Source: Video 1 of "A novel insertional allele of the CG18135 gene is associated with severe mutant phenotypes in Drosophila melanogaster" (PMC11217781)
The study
The authors isolated a new P{lacW} transposon insertion in CG18135, a gene with no previous phenotypic data, and followed flies carrying it from embryo to adult. Non-GFP larvae, presumed homozygous for the insertion, were placed singly in 48-well plates on standard medium and inspected at least twice a day.

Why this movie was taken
To record one individual, presumably homozygous, at its puparium (pupal case) around the time of adult emergence. It is an ordinary colour, reflected-light recording, single view, 640 by 480 pixels, 371 frames. There is no fluorescent marker; the flies are white-mutant, so eye colour comes from the mini-white gene carried by P{lacW}. Frame interval, playback speed, age, sex and scale are not given, and there is no clock or scale bar.

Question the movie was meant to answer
What does the animal look like and do at this stage, which parts move if any, and does its position relative to the puparium change?

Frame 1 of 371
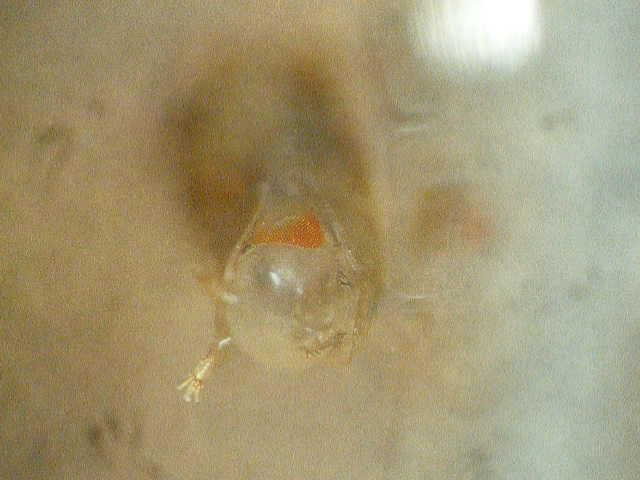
This is a fly at the end of metamorphosis, a pharate adult at the front end of its puparium, the hardened larval cuticle that encased it as a pupa. In normal flies, ecdysis hormones including eclosion hormone and ETH release the eclosion programme. Rhythmic contraction of thoracic muscles expands the ptilinum, an eversible sac on the front of the head, which pushes open the operculum, and coordinated abdominal peristalsis then carries the fly out (PMC7225733). The movie asks whether an animal presumed homozygous for the CG18135 insertion can complete that sequence.

Head development is well advanced: the compound eye has regular facets and orange-red pigment, so mini-white from P{lacW} has been expressed and the ommatidia have differentiated. The body lies mostly within the brown case, whose anterior spiracle still projects as a fingered stalk. Just in front of the eye, a translucent, glossy dome fills the opening. It is probably the inflated ptilinum, which would mean that haemolymph pressure has been raised and emergence has begun, although a stretched pupal membrane or part of the operculum could look similar. One frame cannot show whether the animal is pumping, stalled or dead; cyclic change in the dome would help decide.

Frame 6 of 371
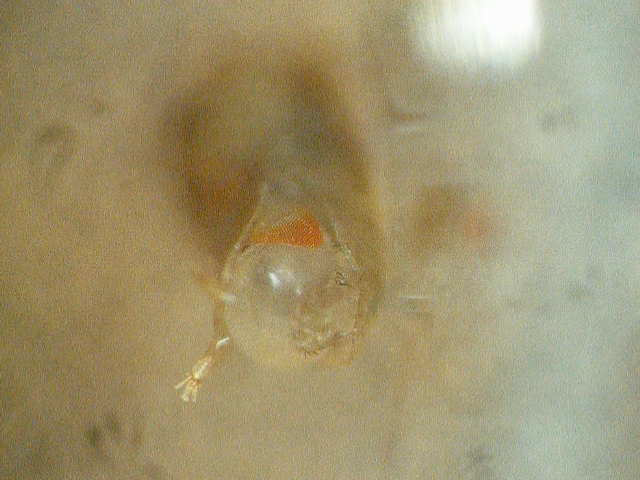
The animal holds still over this short interval. The faceted eye keeps its place against the rim of the opening, the glossy dome in front of it neither swells nor sinks, and the body does not advance past the anterior spiracle. The tiny displacements are shared by the fly, the case and the spiracle, so they are not muscular movements of the animal.

If the dome is the ptilinum, its unchanged bulge means no pressure stroke was visible here. It could be kept full by steady haemolymph pressure, but a membrane stretched passively over the head would look just as still. In normal flies, the contractions of eclosion come in bouts with pauses between them. With the frame interval unknown, six still frames therefore fit a pause as well as a stalled or dead animal, and they say nothing yet about the effect of the insertion.

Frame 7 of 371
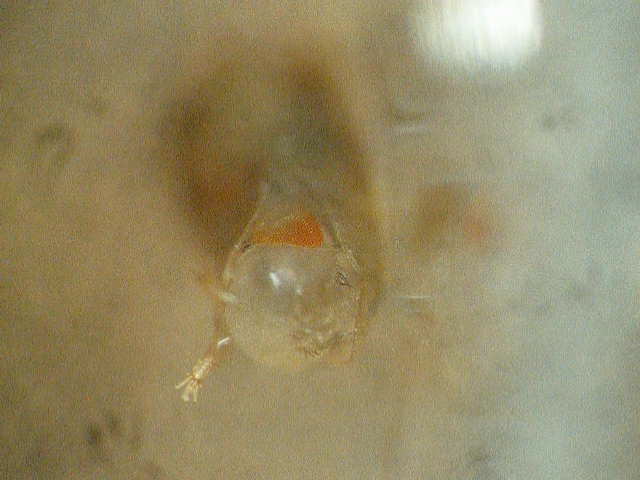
The fly remains at rest in the mouth of its puparium. From one frame to the next, the eye keeps its position against the edge of the opening, the dome keeps its outline, and the wrinkled material along the dome's margin neither folds nor stretches. The anterior spiracle, carried on the case rim, also keeps its place, and the fly has not advanced past it. The slight softening of the eye facets is an image-quality change, not a change in the ommatidia.

A single frame step adds little to the earlier stillness. It shows no pressure stroke, but a pumping cycle could be much longer than this step, so a pause, a stall and death all remain possible. Whether the dome is a ptilinum held under pressure or a passive membrane is also still open.

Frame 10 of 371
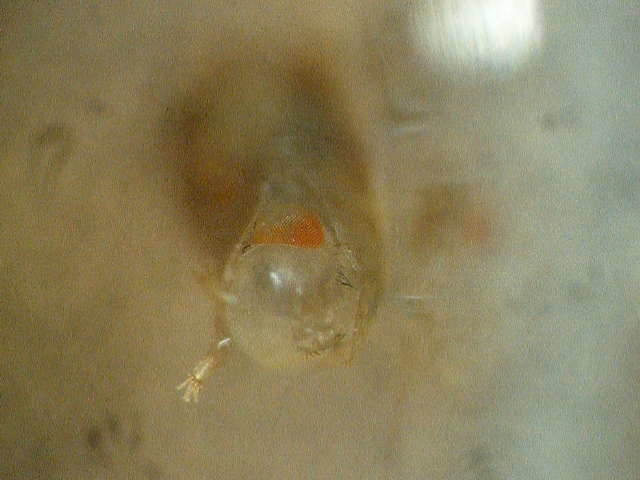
The fly is still not making a visible emergence movement. Over these three frame steps the eye stays against the rim of the opening, the dome neither fills nor empties, and the head gains no ground on the anterior spiracle. The eye facets look crisper again, but this comes and goes with image sharpness and is not a change in the ommatidia.

The fine dark marks at the side of the dome now look more like short bristles than simple creases. If they are, the head epidermis has probably already made pigmented adult bristles, which would fit the late pharate stage suggested by the eye. They do not move relative to the dome, so there is no sign of the head being pushed or drawn back. Mature cuticle says nothing about whether the muscles and eclosion circuits work, so a pause, a stall and death remain equally open, as does the identity of the dome.

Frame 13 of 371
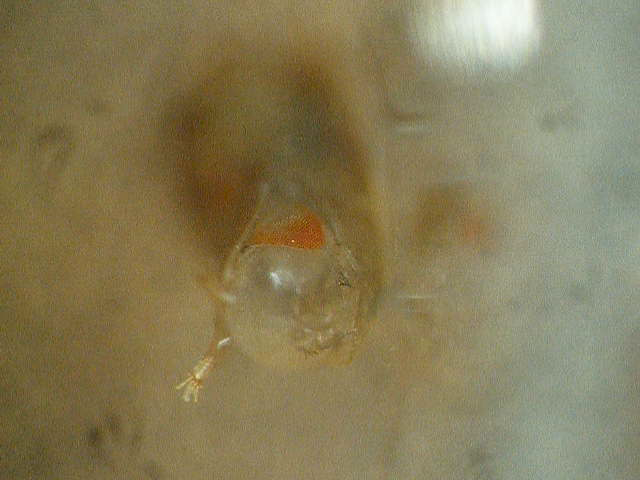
The head may be making its first slight movement, suggesting that some muscle or pressure activity remains. The lower border of the eye, nearly straight before, becomes gently bowed as it edges toward the dome rather than away from it. The bristle-like marks at the dome's side draw into a tighter cluster, and one of the dome's two highlights fades. The anterior spiracle stays in place and the bowed border persists through the last two frames, so a shift of the whole view is unlikely to explain it, although changing exposure and sharpness could exaggerate it.

Because the eye bulges into the dome, a small loss of fullness is a likelier cause than a pressure rise, which should press the border back. A slight tilt of the head beneath a passive membrane would look similar. This weakens the case for a dead animal without ruling it out. The fly gains no visible ground out of the puparium, and a return stroke is needed to show pumping.

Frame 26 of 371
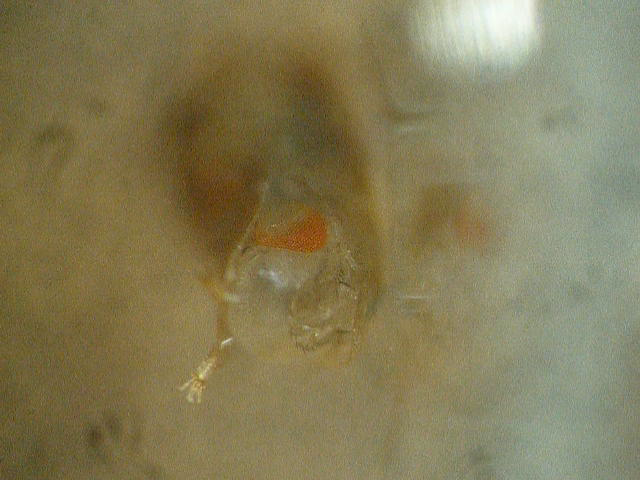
The soft dome on the fly's head is losing its fullness, probably because haemolymph is draining back into the body as pressure falls. It is smooth and taut at first. Folds then appear and deepen along the side away from the spiracle, slowly at first and most clearly over the last few frames. Its compact highlight breaks into a dimmer patch as the surface buckles. The rounded end of the eye bulges slightly toward the slackening dome, while the case and anterior spiracle hold their positions until the last frame or two, so the change begins in the head.

This collapse fits a ptilinum better than a membrane stretched passively over the head, though a head shifting beneath such a membrane could also wrinkle it. The eye border's earlier forward bowing was probably its first sign. The animal is probably alive, with the muscles that raise head pressure relaxing after a stroke; a leak is less likely. Refilling would establish pumping. The head has not moved visibly farther out.

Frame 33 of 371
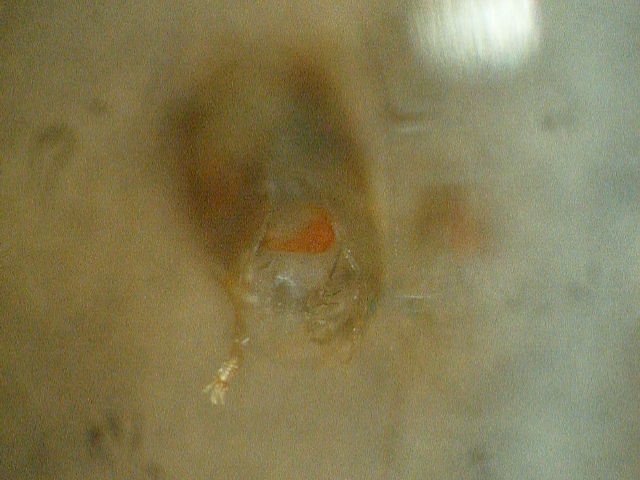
The head sac keeps emptying, and the front of the puparium closes in around it, as expected if haemolymph pressure had been holding the opening apart. Step by step the dome loses fullness below the eye, a dark hollow forms beneath its highlight, and the folded membrane at its far side draws back toward the head. Over the same frames the case edge bearing the anterior spiracle swings inward, by about a third of the width of the exposed eye, while the surroundings stay put. The spiracle therefore rides on a flexible part of the case.

This coupling strengthens the ptilinum reading. The split anterior case is probably recoiling elastically as pressure falls, although head muscles drawing in the sac could contribute. The eye shifts sideways with the case edge, but less far, and edges slightly forward instead of retreating, so the sac is losing volume without the head withdrawing. Head and case edge are thus moving together, and a sideways head movement may carry part of the swing. No refilling is visible yet, so repeated pumping remains unproven, and the fly has gained no ground.

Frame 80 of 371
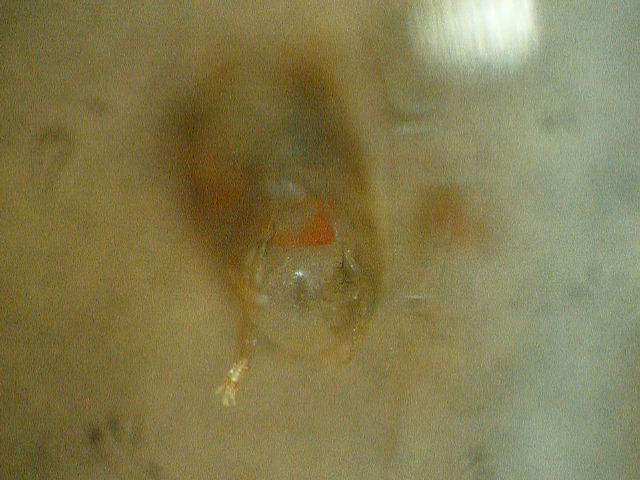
The fly finishes emptying its head sac, rests, and then draws its head back a little, a new active movement that makes it almost certainly alive. The case edge bearing the spiracle completes its inward swing soon after the start and then holds still, while the membrane under the eye lies low with a speckled highlight and the eye creeps forward. About midway the eye, the highlight on the membrane and the creased lobe retreat together, the eye by about a fifth of its exposed width. The sac's front outline becomes a clear, smooth curve as it comes away from the rim of the opening, and less of the eye shows.

Because these parts move together, withdrawal of the head explains most of the change. The membrane does tighten and its highlight brightens, so a little haemolymph may have entered or been redistributed, but the sac stays narrower and shorter than at the start and its far side stays dark and creased. The case edge does not reopen either. This is therefore not a full refill, and the stroke brings no advance. Neck or thoracic muscles could pull the head in, but the movie does not show which.

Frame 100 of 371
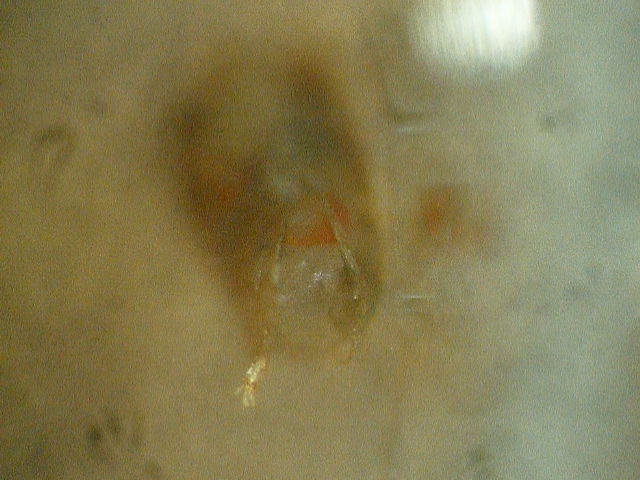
The fly stays in a low-pressure state and its head sac softens further. The highlight that had gathered on the membrane breaks into fine specks, and the sac narrows while keeping most of its forward reach, so little more volume is lost.

The case edge bearing the spiracle makes a second inward swing, fast at first and then slowly, bringing it well inside the position it reached after the sac emptied. The eye and the membrane shift sideways in the same direction, and a strip of eye appears beyond the opposite rim. The head is therefore probably turning or being carried sideways, and elastic recoil of the case around a softer sac could close the rest of the gap. Since the sac was never refilled before this swing, pressure loss cannot be its only cause.

The border of the eye edges forward early and slips back by the end, without net advance. The animal can evidently change its head pressure and head position, but so far neither brings visible progress out of the case.

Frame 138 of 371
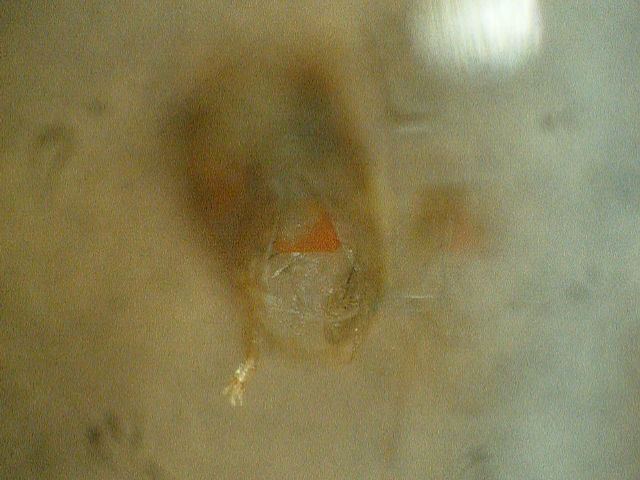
The fly's soft head sac buckles inward and then partly rounds out again, a brief indentation at low pressure rather than the emptying of a full sac. The finely rumpled dome holds its shape at first, then sinks midway through the interval as broad creases spread across it, deepening into dark diagonal folds while its front edge is drawn back from the rim. By the end, the side nearer the spiracle has rounded, while folds remain on the opposite side. A further pressure drop or a pull by head muscles could indent it; the prompt recovery speaks against a leak.

The case edge bearing the spiracle now swings outward, the first reopening seen. Almost all of this happens before the deepest folding, so sac pressure cannot be the force behind it. The strip of eye beyond the opposite rim disappears at about the same time, so the head is probably turning back and carrying that edge with it. The eye border moves forward, slightly slanted at the moment of deepest folding, but this is too small to count as emergence, and the head remains within the case mouth.

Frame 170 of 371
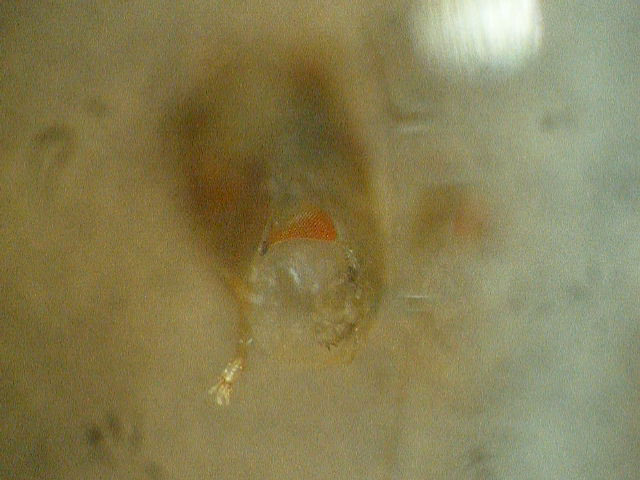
The fly buckles its soft head sac once more and then begins its first clear refill. The membrane that had partly rounded sinks again, about sixteen frames after the previous deepest folding, recovers, and stays finely rumpled with folds on the side away from the spiracle. A faster change follows over less than ten frames. The membrane next to the eye becomes smooth and rounded, with one central highlight, and the sac's front edge reaches the rim of the opening, while folds remain to the side. Contracting thoracic or abdominal muscles, both out of view, have probably raised head pressure. A sac that empties, rests, buckles and refills is being pumped, as expected of a ptilinum.

The eye's border is pushed back into an arch at the same moment, by about a fifth of its exposed width, and its facets sharpen right across the exposed strip, so the head has probably tilted as well. The spiracle-bearing case edge moves slightly inward with the buckling, then swings outward through the second half, continuing as the sac rounds up. Here pressure and reopening do coincide, though head movement could add to the push. The fly still makes no clear advance.

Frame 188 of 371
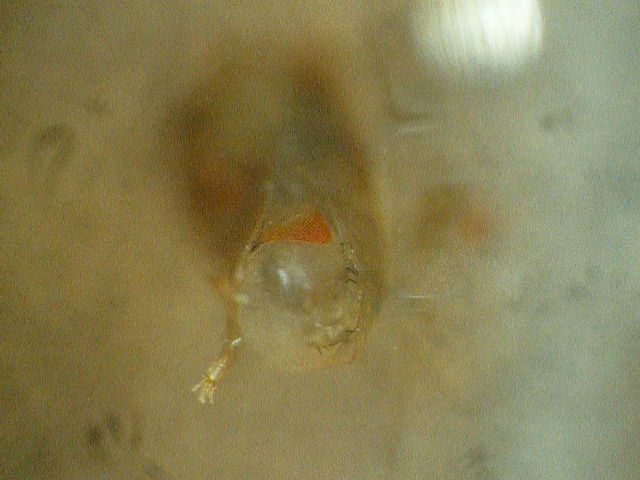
The fly continues the refill begun at the end of the last interval, slowly and without another visible collapse, so the muscles that pressurise the head are probably sustaining their contraction. The membrane beside the eye becomes smoother and more domed and its highlight brightens and broadens. The crumpled patch on the side away from the spiracle loosens, but its folds never flatten out, so the sac stays only partly filled.

The spiracle-bearing case edge swings steadily outward, furthest by the end, widening the opening around the sac. This again links filling with reopening. The eye also drifts toward that edge, however, by about a quarter as far, so a sideways shift of the head is probably adding to the push.

The force seems to spread the flexible case wall more than it moves the fly out: the eye border creeps forward only marginally, and the head remains in the case mouth. Whether the thrust is weak or the body is held behind the head cannot be told from this view.

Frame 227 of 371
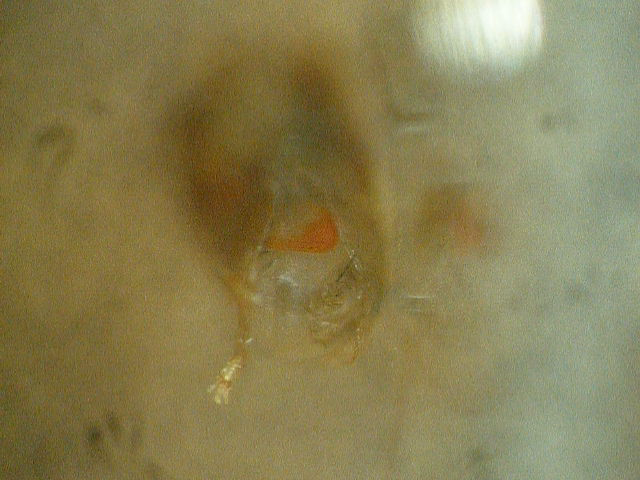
The fly completes its pressure stroke, holds the head sac full for about 25 frames and then lets it go. Within the first few frames the sac tightens into a nearly complete globe with two sharp highlights, and the bristles at its side spread apart, matching its state at the start of the movie. The case edge bearing the spiracle keeps swinging outward until it is spread almost as widely as then. Late on, the eye starts to bulge forward and the highlights fade; folds then spread from the far side and the sac's translucent front shrinks back. Haemolymph is probably draining out of the head as the pressurising muscles relax.

The case edge starts inward as the sac slackens and makes most of its swing afterwards. This order, with a plateau and then recoil following pressure loss, is the best support so far for sac pressure wedging the flexible case open, although the eye moves in the same direction and head movement may contribute.

This emptying repeats the first one, about 195 frames earlier, so the strokes form a slow cycle. As the sac empties, the eye moves into, or is uncovered by, the space it gives up, so this is not net advance. Even a full, sustained stroke has not brought the head out.

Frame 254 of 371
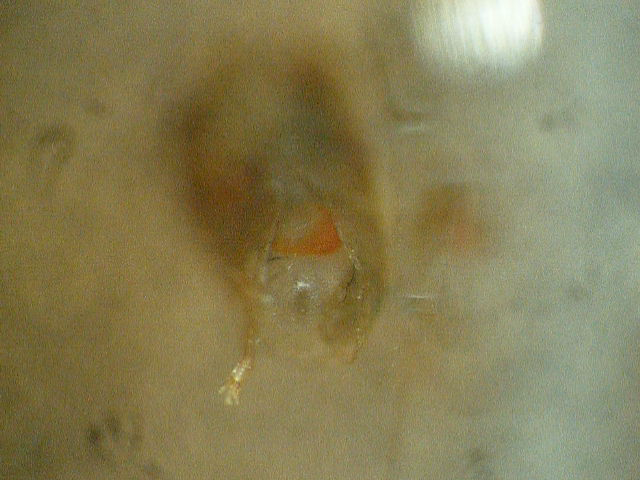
The fly finishes emptying its head sac and settles into a low-pressure pause, much as it did after the first emptying. The coarse folds on the side away from the spiracle smooth out early, leaving a soft lobe set off from the rest of the sac by a dark cleft. The membrane beside the eye becomes a low mound with a finely speckled highlight, and then hardly changes. A little haemolymph has probably flowed back or redistributed within the sac, without a strong power stroke.

The spiracle-bearing case edge completes its inward swing within a few frames, holds for about twenty, and moves inward again only at the very end. The early part fits recoil of the flexible wall around an emptying sac. Smoother folds alone are therefore not good evidence of a power stroke.

The eye's border straightens and moves forward by about a tenth of the eye's exposed width as the sac drains, then starts to slip back at the end. The fly has stopped pushing for now and remains in the case mouth. Because the earlier emptying ended in the same pose, this looks more like a regular part of the cycle than tiring.

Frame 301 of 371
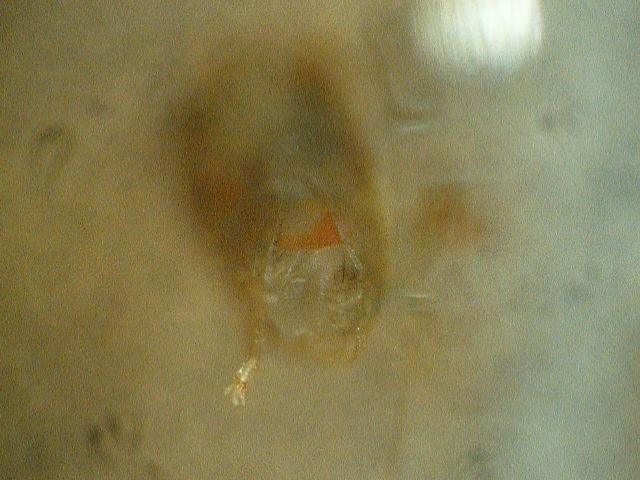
The fly stays at low pressure for most of this interval, then its head sac abruptly buckles, repeating in order what it did before its last refill. The head first draws back slightly, as it did more strongly before, and the sac's front outline becomes distinct. The membrane beside the eye keeps its low mound and speckled highlight, while the lobe on the side away from the spiracle darkens and narrows. Near the end, the highlight is lost and coarse folds spread across the whole sac. Since no power stroke preceded this, the pause must have left some haemolymph in the sac; a further pressure drop or active retraction by head muscles probably removed the support.

The spiracle-bearing case edge drifts inward, holds, and then gives back well over half of that swing, mostly just before the coarse folds appear. A strip of eye appears beyond the opposite rim during the inward drift and fades with the outward swing. The same pairing accompanied the earlier buckling, so a head turn probably belongs to the cycle and helps move the case edge.

The eye's border ends slightly farther back, so the fly is still active but has not advanced.

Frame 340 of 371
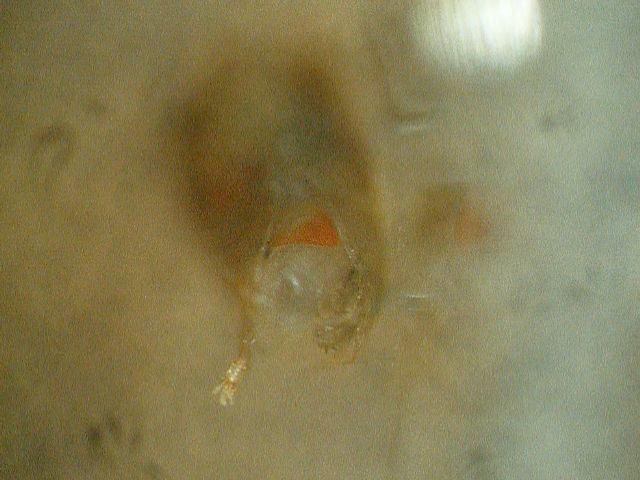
The fly buckles its head sac twice and then begins another power stroke, repeating the sequence that led to its previous refill. Coarse folds cover the whole sac, partly smooth, and return about sixteen frames later, the same spacing as in the earlier pair, before giving way to a finely speckled surface. Only at the end does the membrane beside the eye round into a smooth dome with a central highlight, probably as thoracic or abdominal muscles drive haemolymph forward. Each step follows its earlier counterpart by nearly 180 frames. Such close repetition suggests a patterned motor programme rather than faltering attempts, though what pulls the sac in cannot be seen.

The spiracle-bearing case edge barely moves during the buckling but swings outward with this final filling, again linking sac pressure to the spreading of the case.

On the opposite side, the dark bristle-like marks swing back and forth as the folds change, so they sit on moving head cuticle or membrane. The dark, creased lobe there is pushed forward, perhaps squeezed aside by the filling sac. The eye's border arches back slightly, and the head still gains no clear ground.

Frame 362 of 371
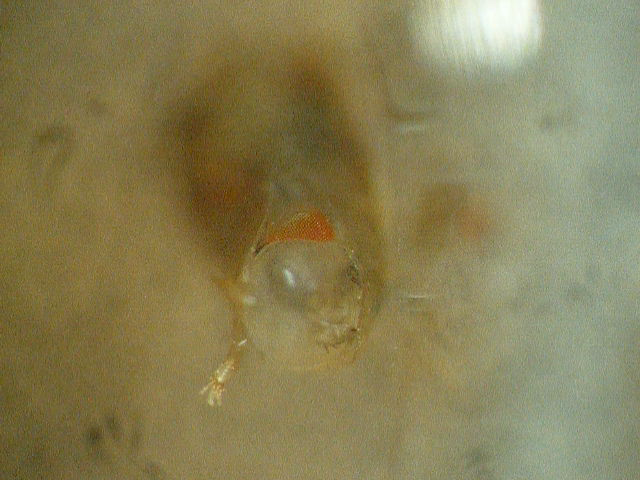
The fly builds its latest pressure stroke and holds it, probably through sustained contraction of the muscles that force haemolymph into the head. Most of the filling comes early: the membrane beside the eye tightens into a smooth dome with a compact, brighter highlight, then changes little. The creased lobe on the side away from the spiracle loosens and pales but stays wrinkled, so the sac again fills unevenly. A broad, translucent front edge also becomes clearer, either sac membrane or a thin sheet stretched by it.

The spiracle-bearing case edge keeps swinging outward after the dome has rounded up, as in the earlier sustained stroke. This lag fits a flexible wall yielding slowly to steady pressure, though a drift of the eye toward that edge suggests head movement helps.

The eye's border is pressed back into a deeper arch rather than carried forward. The fly can still generate strokes this late in the recording, yet they widen the opening without visibly bringing the head out.

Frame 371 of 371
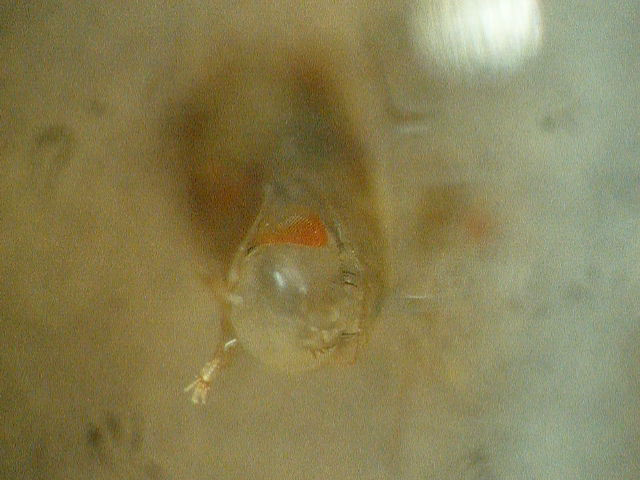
The fly ends the recording at full stroke, with sustained muscle contraction probably still packing haemolymph into the head. The sac tightens into a nearly complete globe, as it did in the previous stroke nearly 180 frames earlier, and its dome and translucent front now share one smooth outline. That favours the front being sac membrane rather than a separate sheet. The creased lobe shrinks but persists, while the bristle-like marks fan apart and a bristled margin emerges beside the eye, as expected if head cuticle is being stretched or turned into view.

The spiracle-bearing case edge swings outward throughout, keeping pace with the sac. The eye drifts less in the same direction, so head movement may help. Its border edges forward a little, but only back to about where it lay at the start.

The animal can clearly pump its ptilinum and spread the case repeatedly, in cycles that closely repeat, yet its head stays at the case mouth. Weak thrust, a body held back and an unfinished normal attempt all remain possible; without a control, the movie cannot tie this to the insertion.

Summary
In normal flies, rhythmic contraction of thoracic muscles expands the ptilinum, an eversible head sac that pushes open the operculum, and abdominal peristalsis then carries the fly out (PMC7225733). Here a pharate adult, its faceted eye pigmented, lies in an already open case and runs almost twice through one slow pumping cycle. Time can be given only in frames. The sac is full at the start, empties from about 20 to 40 as the case edge bearing the anterior spiracle swings inward, and rests. The head then draws back (60–75), without a full refill, and the case edge swings farther in. The soft sac buckles twice (deepest near 128 and 144), refills from about 160, and snaps into a taut globe near 189 that holds until about 216. The same order follows: emptying, rest, a weaker withdrawal, two bucklings (306, 322), refilling from about 338 and a full globe by 371. Matching events lie about 175–195 frames apart. The muscles responsible are inferred, not seen. The eye ends close to where it began, so repeated full strokes deform the opening without bringing the head out.

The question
The movie answers this partly. It clearly shows a live pharate adult with a differentiated, pigmented eye, held at the mouth of its puparium. The moving parts are the head sac, probably the ptilinum (full at 1, 190–216 and 371; low at 40–60 and 230–254; buckled near 128 and 306), the flexible case edge, which swings by almost the width of the exposed eye, and the head, which slides back and forth and shifts sideways. Frames 1 and 371 show no net advance out of the case. Whether the animal later emerged or died is not shown. The abdomen and legs cannot be seen, and neither genotype nor a control is available, so the movie cannot show that the insertion causes the failure to advance.

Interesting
1. The two cycles are nearly identical, down to paired bucklings sixteen frames apart in each. The ptilinum programme is therefore probably intact, and the missing step may be the exit itself. In other work, flies lacking eclosion hormone (kept alive by restoring it in the Inka cells) inflated the ptilinum repeatedly and often opened the operculum, yet almost none fully emerged; they lacked rhythmic peristalsis (PMC7225733). The repetition is clear, the comparison a guess. Side-view filming of head, thorax and abdomen beside controls would test it.

2. The case edge keeps spreading after the sac has rounded up (163–212, 340–371) and recoils after collapse. The wall may yield slowly, so stroke duration could matter as well as peak pressure. Confidence is moderate: the head shifts in the same direction, and the edge also moves while the sac is soft (80–120). Tracking sac, head and edge together, and stretching empty cases, would test it.

3. The sac fills unevenly: creases on the side away from the spiracle persist even at full stroke (212, 371). Unshed pupal cuticle might tether it, or ptilinal folds may normally open last. Confidence is low. Dissection, freeing the membrane and comparison with wild-type flies could distinguish these.

